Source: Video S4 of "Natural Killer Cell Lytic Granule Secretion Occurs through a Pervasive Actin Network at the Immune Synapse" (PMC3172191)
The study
NK cells kill diseased cells by secreting toxic lytic granules at the contact with their target, the immunological synapse. The authors use high-resolution microscopy of the NK-92 human NK cell line to ask how granules reach and fuse with the membrane there. In place of a target cell, the cells are activated on a dish coated with antibodies to NKp30 and CD18.

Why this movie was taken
To follow granules and their release in the same live cell. LysoTracker Red (red) labels acidic lytic granules. pHluorin-LAMP1 (green) is a pH-sensitive GFP sent to the granules; it is dark at acidic pH and fluoresces at neutral pH, so it serves as a degranulation reporter. Imaging is by TIRF, which shows only about the first 100 nm next to the glass. Single panel, 1 frame per minute for about an hour, starting at about the time of activation; the clock reads h:min:s. No scale bar is visible in the frames seen.

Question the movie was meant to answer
How do granule appearances at the membrane compare with degranulation events in number, place and time?

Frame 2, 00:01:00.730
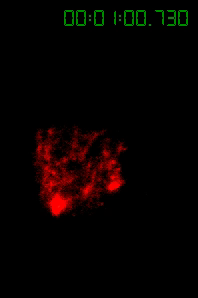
An NK cell carries its killing machinery in lytic granules, acidic secretory lysosomes packed with perforin and granzymes. In NK cells generally, receptor engagement reorganises cortical actin and draws granules along microtubules toward the centrosome, which moves to the synapse; granules then cross the cortex, dock and fuse. Here antibodies to NKp30, an activating receptor, and CD18, the integrin β2 chain of LFA-1, replace the target cell, so the synapse forms flat on the glass. LysoTracker reports acidic granules within about 100 nm of it. Fusion lets protons escape, so pHluorin-LAMP1 should light up while that granule loses LysoTracker. The test is whether a granule's arrival at the membrane is enough for its release.

The NK cell brings acidic compartments to the glass within the first minute: none is detectable at 0 min, probably because the cell has not yet settled, and by 1 min they fill a broad contact. None shows release, since LysoTracker is present and pHluorin-LAMP1 is not detectable. The strongest LysoTracker signal sits in two patches near one margin, probably clustered granules not resolved individually, with a weaker patch between them. The faint mesh across the rest of the footprint may be smaller acidic vesicles or dye background. Granules have therefore not yet gathered at the centre of the contact, and access to the membrane precedes any detectable degranulation.

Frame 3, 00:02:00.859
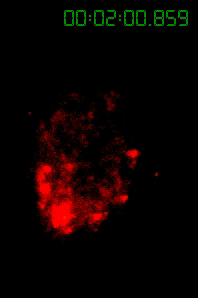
The NK cell is spreading over the antibody coat while more acidic granules come within reach of the membrane, still without clear release. The LysoTracker footprint is roughly 40% larger than a minute ago, having advanced both beyond the main granule cluster and on the side away from it. This probably reflects actin-driven spreading, with CD18 providing adhesion. Away from the cluster the new zone holds only faint acidic signal, so the membrane is probably advancing ahead of the granules there; on the cluster's side the new zone is already rich in them.

The main cluster has enlarged, and bright patches have appeared along the neighbouring margin and at the opposite edge. Granules could have descended from deeper cytoplasm or slid along the cortex; one frame per minute cannot separate these, or show which earlier patch became which. The distribution remains peripheral, with no sign yet of gathering at the centre.

No distinct pHluorin-LAMP1 spot has appeared. A barely perceptible tint inside the largest cluster, present in both frames, is too weak to count as fusion. Arrivals are increasing without matching degranulation.

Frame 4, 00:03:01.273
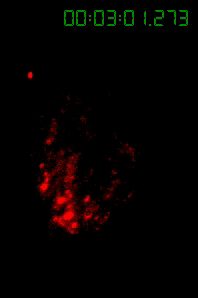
The granules' access to the membrane is proving reversible: LysoTracker falls across the contact, yet no distinct pHluorin-LAMP1 spot appears. The large cluster now shows as several smaller patches, and the bright patches at the opposite margin have faded. Granules have probably shifted along the cortex or lifted a little out of the evanescent field, before any stable docking. Fusion would also remove LysoTracker, but should leave a pHluorin signal, although a brief flash could fall between frames. Because the faint background drops too, bleaching or a small focus change may contribute, and less saturation alone could make the cluster look broken up.

Acidic compartments also form a clearer band running inward from the cluster, perhaps along microtubules, but the centre stays nearly empty.

The spreading I inferred earlier is now less certain: acidic signal in that zone has mostly faded, and LysoTracker does not mark the cell edge.

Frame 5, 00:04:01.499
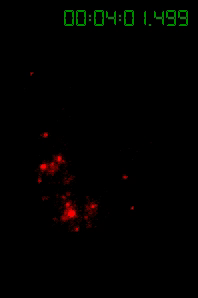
The NK cell now keeps only a few compact groups of acidic granules within reach of the membrane, and still no distinct pHluorin-LAMP1 spot marks release. The brightest lower group stays almost where it was, so some granules may be held there by tethers or cortical actin, though at one frame per minute their identity is uncertain. Along the neighbouring margin, LysoTracker spots have rearranged into a new cluster, and two small spots stand near the opposite edge, so granules are probably still moving along the cortex or arriving from above.

The inward band has nearly vanished, so I would no longer read it as sustained delivery along microtubules; its vesicles may have lifted away. Bleaching or focus drift probably adds to the loss, since the diffuse signal and an isolated spot beyond the main footprint dim too. With no pHluorin gain, the loss of LysoTracker is not evidence of degranulation, and the granules remain peripheral.

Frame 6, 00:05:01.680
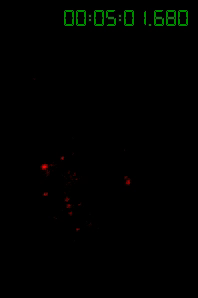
The NK cell has lost most of its acidic granules from the membrane-proximal layer within a minute, again without a distinct pHluorin-LAMP1 spot. The large lower group, the brightest a minute ago, is down to a short row of small, separate LysoTracker spots, and the group beside it has nearly gone. That weakens my suggestion that tethers or cortical actin held the lower group in place; most of its granules probably retreated into deeper cytoplasm. Simultaneous neutralisation of so many granules should have left pHluorin signal, so mass degranulation is unlikely.

The loss is uneven. One spot at the neighbouring margin stays bright in place, perhaps a docked granule, and the one near the opposite edge has strengthened slightly, shifted and gained a faint companion, suggesting local movement or arrival. Bleaching or focus drift may contribute, but uniform dimming alone would not explain this. Persistence at the membrane for about a minute has still not led to detectable release.

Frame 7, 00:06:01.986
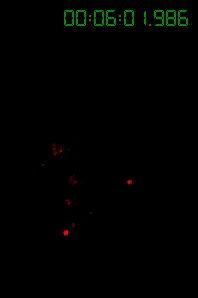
The NK cell is exchanging the acidic granules near its membrane rather than simply losing them, and still no distinct pHluorin-LAMP1 spot marks release. A bright LysoTracker spot has appeared at the lower margin, and a loose group of granules has gathered along the neighbouring margin. They may have descended from deeper cytoplasm or moved sideways; one frame per minute cannot tell. These gains show that bleaching or a uniform focus change cannot account for the pattern.

The spot I called perhaps docked has shrunk to a faint remnant without pHluorin gain, so it was more likely held only briefly, and may have moved into the new group nearby. The spot near the opposite edge has instead stayed almost in place and brightened as its companion vanished, probably by settling closer to the membrane or merging its signal with the companion's. It is now the best candidate for a tethered granule, yet it remains acidic and unfused.

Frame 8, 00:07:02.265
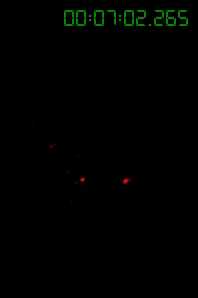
The NK cell keeps turning over its membrane-proximal granules, and longer residence at the membrane has still not brought release. The bright granule, or tight group, that reached the lower margin a minute ago has gone, along with its small neighbours. With no pHluorin-LAMP1 spot in their place, they most likely withdrew from the evanescent field or moved sideways, though a brief fusion between frames cannot be excluded.

The loose group along the neighbouring margin has faded to a trace, so it too probably lifted away. A compact, bright LysoTracker spot now stands well inside that margin, right beside a place where a faint acidic group lay a minute ago. One of that group has probably settled against the membrane, or its granules have drawn together. The spot is too far from the marginal group to be its simple continuation, so this is exchange rather than convergence on the centre.

The spot near the opposite edge persists, slightly shifted and broader, perhaps with a second granule beside it. Present for several minutes, it still fits loose tethering, with some lateral freedom. If it is the same granule, it remains acidic, so tethering and fusion appear to be separate steps.

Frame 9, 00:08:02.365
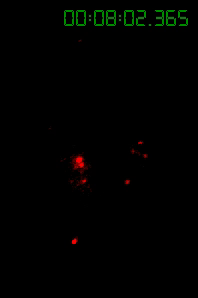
The NK cell is bringing a new wave of acidic granules to its membrane, and still none has visibly fused. A large LysoTracker cluster with two bright cores and a diffuse halo now sits beside the compact spot noted a minute ago, where only faint spots lay before. A bulk arrival from deeper cytoplasm seems more likely than local sliding, as too few granules were nearby to supply it; the halo may be granules slightly higher in the evanescent field. Small spots have also appeared beyond the opposite-edge granule, and a bright one far out at the lower margin. A focus change alone is unlikely, because a granule on the far side of the contact faded meanwhile.

Two spots stayed almost in place, the compact one dimmer and the opposite-edge one now tighter, which strengthens the case for tethering there. With no pHluorin-LAMP1 gain at either, recruitment and retention still outpace detectable release, and arrivals remain scattered rather than converging on one site.

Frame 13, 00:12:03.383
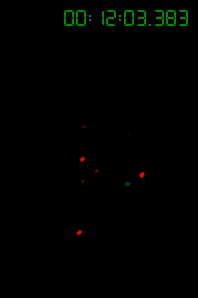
The NK cell has now made its first clear release, probably from the opposite-edge granule that had seemed tethered for minutes. That granule stayed acidic until about 9 min, and its LysoTracker signal broke up by 10 min. By 11 min a distinct pHluorin-LAMP1 patch occupied its place, still there but dimmer at 12 min. This order fits docking followed by fusion and proton loss, although a different granule could have fused there unseen between frames. The lingering patch suggests LAMP1 disperses slowly from the site; its dimming could be diffusion, re-acidification after retrieval, or bleaching.

Most of the large cluster left the membrane by 9 min without matching pHluorin, so bulk arrival was again reversible. A bright granule near the release site jumped closer between 9 and 10 min, then crept nearer, while the lower-margin granule edged steadily inward. Both remain acidic, so fusion selects individual granules rather than every persistent or neighbouring one.

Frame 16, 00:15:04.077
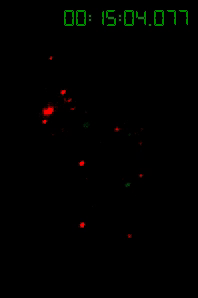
The NK cell makes a second release at a new site, well away from the first, while most acidic granules stay unfused. A distinct pHluorin-LAMP1 patch appears by 14 min, where a faint LysoTracker spot seen at 12 min had nearly vanished by 13, and it dims by 15. A much weaker pHluorin spot, visible from 14 min, also lies where a faint acidic spot had been; it may be a third release. If these are the same granules, dim ones can fuse while bright neighbours do not.

Between 13 and 14 min a large acidic cluster, with smaller granules around it, reaches the membrane at the periphery beyond the second site, without pHluorin of its own. Long-resident granules also remain acidic: the lower one has edged inward, and the one beside the first release has dimmed in place, perhaps lifting slightly. The first pHluorin patch still holds its position after four minutes, suggesting that LAMP1 is retained locally, rather than spreading freely.

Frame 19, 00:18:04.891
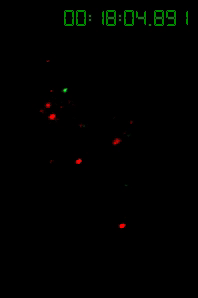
The NK cell makes its clearest release so far, caught in transition. A bright acidic granule beside the large peripheral cluster sits at the membrane at 15 min. By 16 min pHluorin-LAMP1 overlaps its LysoTracker signal, and by 17 min almost only pHluorin remains. Proton escape through a fusion pore explains this order best. The slight offset between the two signals could mean incomplete neutralisation, movement between exposures, or a second granule. This spot stays compact and bright to 18 min, so LAMP1 disperses slowly here too, while the older patches have faded nearly away.

The fused granule was bright, so dimness does not mark the granules that fuse. Its neighbours stayed acidic as the cluster resolved into separate granules, and a granule near the second release came and went without pHluorin. One long-resident granule has barely moved, while the lower one either travelled far in the last minute or was replaced. Granules still come and go far more often than they release, and release sites remain scattered.

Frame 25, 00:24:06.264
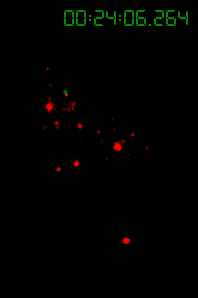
The NK cell keeps delivering and withdrawing acidic granules for six minutes without a clear new release. A bright granule in the peripheral cluster gives way to smaller, dimmer ones at 21 min, a bright spot is back in its place by 22, and it is lost again by 24. With no pHluorin-LAMP1 gain, this looks like a granule or group approaching and leaving repeatedly. At 24 min LysoTracker rises sharply at two clusters and at scattered smaller spots. A slight focus shift could contribute, but new arrivals are likely, and none lights up pHluorin.

The third release site stays compact and equally bright from 16 to 22 min, then halves within a minute as an acidic granule appears right beside it. LAMP1 free to diffuse should have left so small a spot long before, so it was probably held there, then partly retrieved, re-acidified or lifted away. The offset acidic spot could be that compartment, or a new granule reaching a used site.

The granule that has sat in the lower contact since at least 11 min has hardly moved and remains acidic. The far lower one crept inward until 23 min, then moved far outward or was replaced.

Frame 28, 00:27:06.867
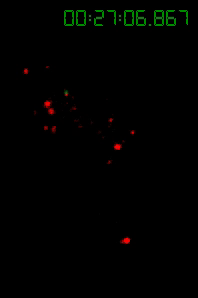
The NK cell withdraws its long-resident lower-contact granule without a new release. That granule, nearly in place since at least 11 min, and a smaller neighbour hold until 25 min, then both vanish by 26 with no pHluorin-LAMP1 gain. They probably lifted away, though a brief fusion could have been missed. About 15 minutes at the membrane therefore need not lead to release. The bright granule across the contact from the peripheral cluster, resident since about 18 min, and the one far out at the lower margin stay bright, so a focus change does not explain the loss.

In the peripheral cluster, LysoTracker elongates at 25 min and resolves into two spots by 27. A packed group has probably loosened, or a second granule arrived alongside. A new granule beyond it, present from 25 min, stays put but acidic.

The third release site keeps a weak pHluorin patch, with the acidic spot still beside it. Some LAMP1 therefore remains in a neutral environment, so any retrieval and re-acidification was incomplete. That neighbour has not visibly fused, so proximity to a used site is not enough.

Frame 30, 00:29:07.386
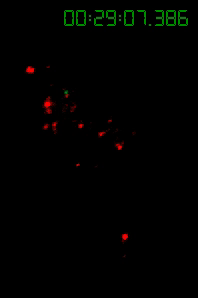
The NK cell settles more acidic granules against its membrane without a new release. Between the peripheral cluster and the resident granule, LysoTracker brightens by 28 min at two places, and both last to 29. The one nearer the cluster had been bright for several minutes until 26 and dimmed only at 27, so it is probably the same granule returning; the other held at most a faint spot. Both probably moved the last fraction of the evanescent field in depth rather than travelling along the cortex. The granule beyond the cluster also brightens and broadens, perhaps joined by another, while one on the opposite side fades. Such opposing changes argue against a focus shift.

The resident granule, compact until 28 min, becomes dimmer and irregular by 29. LysoTracker broke up similarly before the first release, but without pHluorin-LAMP1 this could equally be tilting, lifting or a packed group loosening. The far lower-margin granule creeps inward.

At the third release site, the weak pHluorin patch persists while its acidic neighbour brightens, then dims, with no clear pHluorin gain. It probably moved in depth rather than fused.

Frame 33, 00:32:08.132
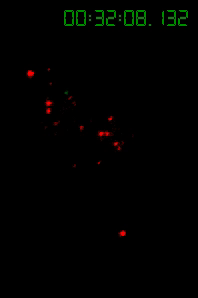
The NK cell keeps loosening and exchanging its acidic granules at the membrane without a new release. The resident granule's irregular shape was not a prelude to fusion: LysoTracker there becomes compact and bright again at 31 min, then resolves into two spots by 32, with no pHluorin-LAMP1 gain. It is therefore probably at least two granules shifting together and apart, so my treating it as one granule now looks wrong. The peripheral cluster similarly separates into two acidic granules by 31 min and stays so, and the group next to the resident elongates into a side-by-side pair.

Two granules below the peripheral cluster hold until 30 min; by 31 one has gone and the other dimmed, most likely through withdrawal, since nearby granules stay bright.

At the third release site, the acidic neighbour is lost by 30 min without any pHluorin rise, supporting movement away rather than fusion. The remaining LAMP1 patch fades gradually in place, perhaps by slow dispersal, retrieval or bleaching.

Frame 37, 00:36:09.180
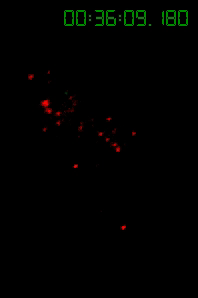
The NK cell keeps its acidic granules in local motion at the membrane, and another four minutes pass without a new release. The two granules of the peripheral cluster crowd into one large LysoTracker patch at 34 min, then separate again by 36, the brighter one slightly further outward. A third granule may have joined briefly, but pHluorin-LAMP1 never rises, so this was clustering rather than fusion. The pair beside the resident granules drifts apart, while the residents stay nearly in place, as if still tethered.

The far lower-margin granule creeps inward, dims strongly by 35 min and partly recovers by 36. Several others dim at 35 too, so a small focus change may contribute, but reversible lifting is plausible. Gains at 36 beside the cluster and at separate sites accompany loss of a granule in the lower contact, so exchange continues.

The third release site's pHluorin patch fades further without moving, about 20 minutes after fusion, which fits slow local clearance of LAMP1, with bleaching possible.

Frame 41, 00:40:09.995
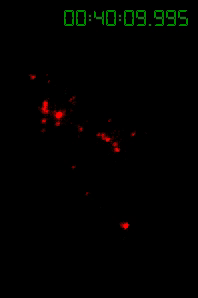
The NK cell concentrates acidic granules at a few places on its membrane without a new release. The granule just inside the peripheral cluster hardly moves, yet its LysoTracker signal climbs each minute and by 40 min is the brightest here, with a diffuse halo. Steady gain in place suggests a granule settling closer to the membrane, or others joining from above. Still acidic, it is strongly recruited but unfused.

The two cluster granules close up into one elongated group, and the pair that had drifted apart beside the residents draws together into a chain by 38 min, so local crowding is reversible. The far lower-margin granule brightens, while the one in the lower contact peaks at 38 min and fades by 40 without pHluorin-LAMP1, probably lifting away. These opposing changes argue against focus drift alone.

The third release site's pHluorin patch is undetectable from 37 min, about 21 minutes after fusion, completing its slow fade through clearance, re-acidification or bleaching. No release signal now remains, although acidic granules are plentiful.

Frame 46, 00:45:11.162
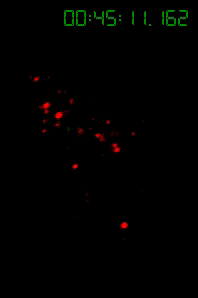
The NK cell makes its first new release in about 28 minutes, and it comes from none of the conspicuous granules. A small pHluorin-LAMP1 patch appears at 44 min between the brightest acidic granule and the dimmer one on its resident side, where no distinct LysoTracker spot lay during the preceding minutes. A granule probably arrived and fused within one frame interval, or was too faint to detect, so long visible residence is not required before fusion. The patch has nearly faded by 45 min, far faster than at the third site, which suggests that LAMP1 can also disperse or be retrieved quickly.

The brightest granule stays put and acidic, weakening any link between strong recruitment and imminent release. The cluster's elongated group contracts into one main spot with smaller ones, the resident chain loosens into two groups, and a granule in the lower contact strengthens, dims and recovers. None gains pHluorin, so exchange still far outnumbers degranulation.

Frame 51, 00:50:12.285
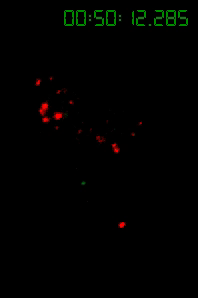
The NK cell enters a more active phase of release, with two clear degranulations at separate sites. A pHluorin-LAMP1 patch appears by 47 min on the inner side of the brightest acidic granule, where only wisps of LysoTracker lay before, lasts to 49 and dims by 50. Its bright neighbour stays acidic, so a pore opened in an adjacent, faint or newly arrived granule. The 44-minute patch has meanwhile disappeared.

By 50 min a compact pHluorin spot lights up in the lower contact just as the granule there, weakened since 47, vanishes. The spot lies a short distance away, so that granule may have slid and fused within a minute, or withdrawn while an unseen one fused.

Fainter pHluorin beside the peripheral cluster at 49, and on a small acidic granule on the opposite side from 48, may be further releases, but both are weak. The cluster, the residents and the far lower granule remain acidic, so release is still selective and dispersed.

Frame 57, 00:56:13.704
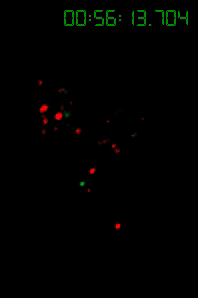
The NK cell now shows pHluorin-LAMP1 returning at used release sites, so secretion may recur at favoured spots instead of always starting somewhere new. In the lower contact, pHluorin peaks at 51 min and fades almost to nothing by 55, then by 56 rises above its first peak in nearly the same place. A second granule fusing there is the likeliest cause; retained LAMP1 re-exposed to neutral pH is possible, but less likely to exceed the first signal. LysoTracker does not show which granule fused.

The patch beside the brightest granule was not simply clearing, as its dimming at 50 suggested: it recovers by 52 and fluctuates to 56, perhaps through further fusion or movement in depth. That neighbour dims at 52 but recovers, still acidic.

Faint pHluorin also appears from 55 min at or beside the old third release site, where an acidic granule comes and goes; it is too weak to count as a release.

A granule reaching the lower contact at 52 stays put and brightens without pHluorin, while the residents dim by 56 without local release. Weak pHluorin beside the small opposite-side granule persists from 54, making the possible release there more credible.

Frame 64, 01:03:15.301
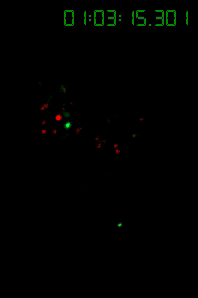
The NK cell releases at three places within one minute, one of them a long-resident granule. The far lower-margin granule, in that area since about 24 min if it is the same one, is still acidic at 60 min; by 61 pHluorin-LAMP1 overlaps its LysoTracker signal, and by 62 almost only pHluorin remains. This order strongly supports fusion in place. Long residence therefore does not exclude release, but the wait can probably be half an hour, or under a minute for granules unseen beforehand.

By 61 min a bright pHluorin patch also returns within about one granule width of the 44-minute site, next to the weak patch beside the brightest granule. It dims, then rebrightens at 63. A second fusion at this spot is likely after so long without signal, although the rebrightening could be movement in depth; the bright neighbour stays acidic.

In the lower contact, pHluorin peaks at 57 min and is gone by 60. A separate small pHluorin spot appears nearby at 61 and has almost vanished by 62, probably a brief release with no granule seen there first. Acidic granules in that area vanish by 60, reappear at 61–62 and vanish again by 63 without pHluorin of their own. The peripheral cluster loses much of its LysoTracker from 60 min, by withdrawal, focus change or bleaching, without matching release.

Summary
NK cells store cytotoxic proteins in acidic granules that must reach, dock at and fuse with the synaptic membrane. Here LysoTracker marks unfused granules, and pHluorin-LAMP1 lights up when a pore neutralises one. At 1–2 min, acidic compartments already lay near the membrane without release. Most had withdrawn by 5 min; from then on, granules arrived, shifted locally and left, while some sites stayed occupied for many minutes.

Three clear releases came at about 11, 14 and 16 min, the last with LysoTracker giving way to pHluorin in place. About 28 minutes without clear release followed, although acidic granules were plentiful at 36 min and one resident left unfused at 26 min after about 15 minutes. Release resumed at 44, 47 and 50 min and probably recurred in the lower contact at 56. At 61 min pHluorin lit up at three places: a far lower-margin granule, the 44 min site again, and briefly in the lower contact. Granules never converged on one central site. Bleaching and focus changes may explain some dimming, but not opposing changes in neighbouring granules.

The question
The movie answers partly. In number, granule appearances greatly exceed detected degranulations: roughly seven to ten releases, depending on repeats and brief spots and excluding weak signals, against about 55–90 granule visits seen in at least two frames after 5 min, depending on how spots are linked. In time, acidic granules are present from 1 min, but clear release starts near 11 min and is intermittent. In other NK-92 cells on these antibodies, release was seen from 15 min and mostly after 30 (PMC5835143). In place, both are scattered; releases occur within the granule-occupied region, often beside granules that stay acidic, and the 16 and 61 min events show fusion in place. Arrival is therefore not sufficient for release. Exact ratios and delays remain unclear: this is one cell and identities are uncertain. One-minute sampling can miss fusions, since another movie of this study, taken every 10 s, shows pHluorin spots lasting only about 10–30 s.

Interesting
1. Residence before fusion varies widely. The far lower-margin granule probably waited over 30 minutes, whereas the 44 min release had no distinct granule beforehand. In cytotoxic T cells, fusing granules dwelt from under a second to 239 s (PMC4546685). Priming may limit fusion more than docking does. Confidence is moderate; test with imaging at several frames per second, granule tracking and Munc13-4 depletion, remembering that Munc13-4 also tethers granules (PMC3831147).

2. LAMP1 clears at different rates: the 44 min patch nearly faded within a minute, while the 16 min patch held steady for six minutes, then halved and lasted about 21. Another movie of this study shows one granule's pHluorin bright for about 8 minutes, then mostly lost within 30 s. NK granules are known to fuse both completely and incompletely (PMC3831147), so full collapse versus restricted pores or local retention could explain this. The difference is clear, its cause uncertain; test with pH pulses, a released cargo reporter and endocytosis inhibitors.

3. Release may be patterned. A 28-minute gap separates early and late events, and pHluorin returns within about one granule width of used sites at 56 and 61 min. Signalling phases or permissive membrane zones could explain this, but confidence is low with so few events. Test many cells with calcium and cortical actin reporters, comparing site reuse with random placement.

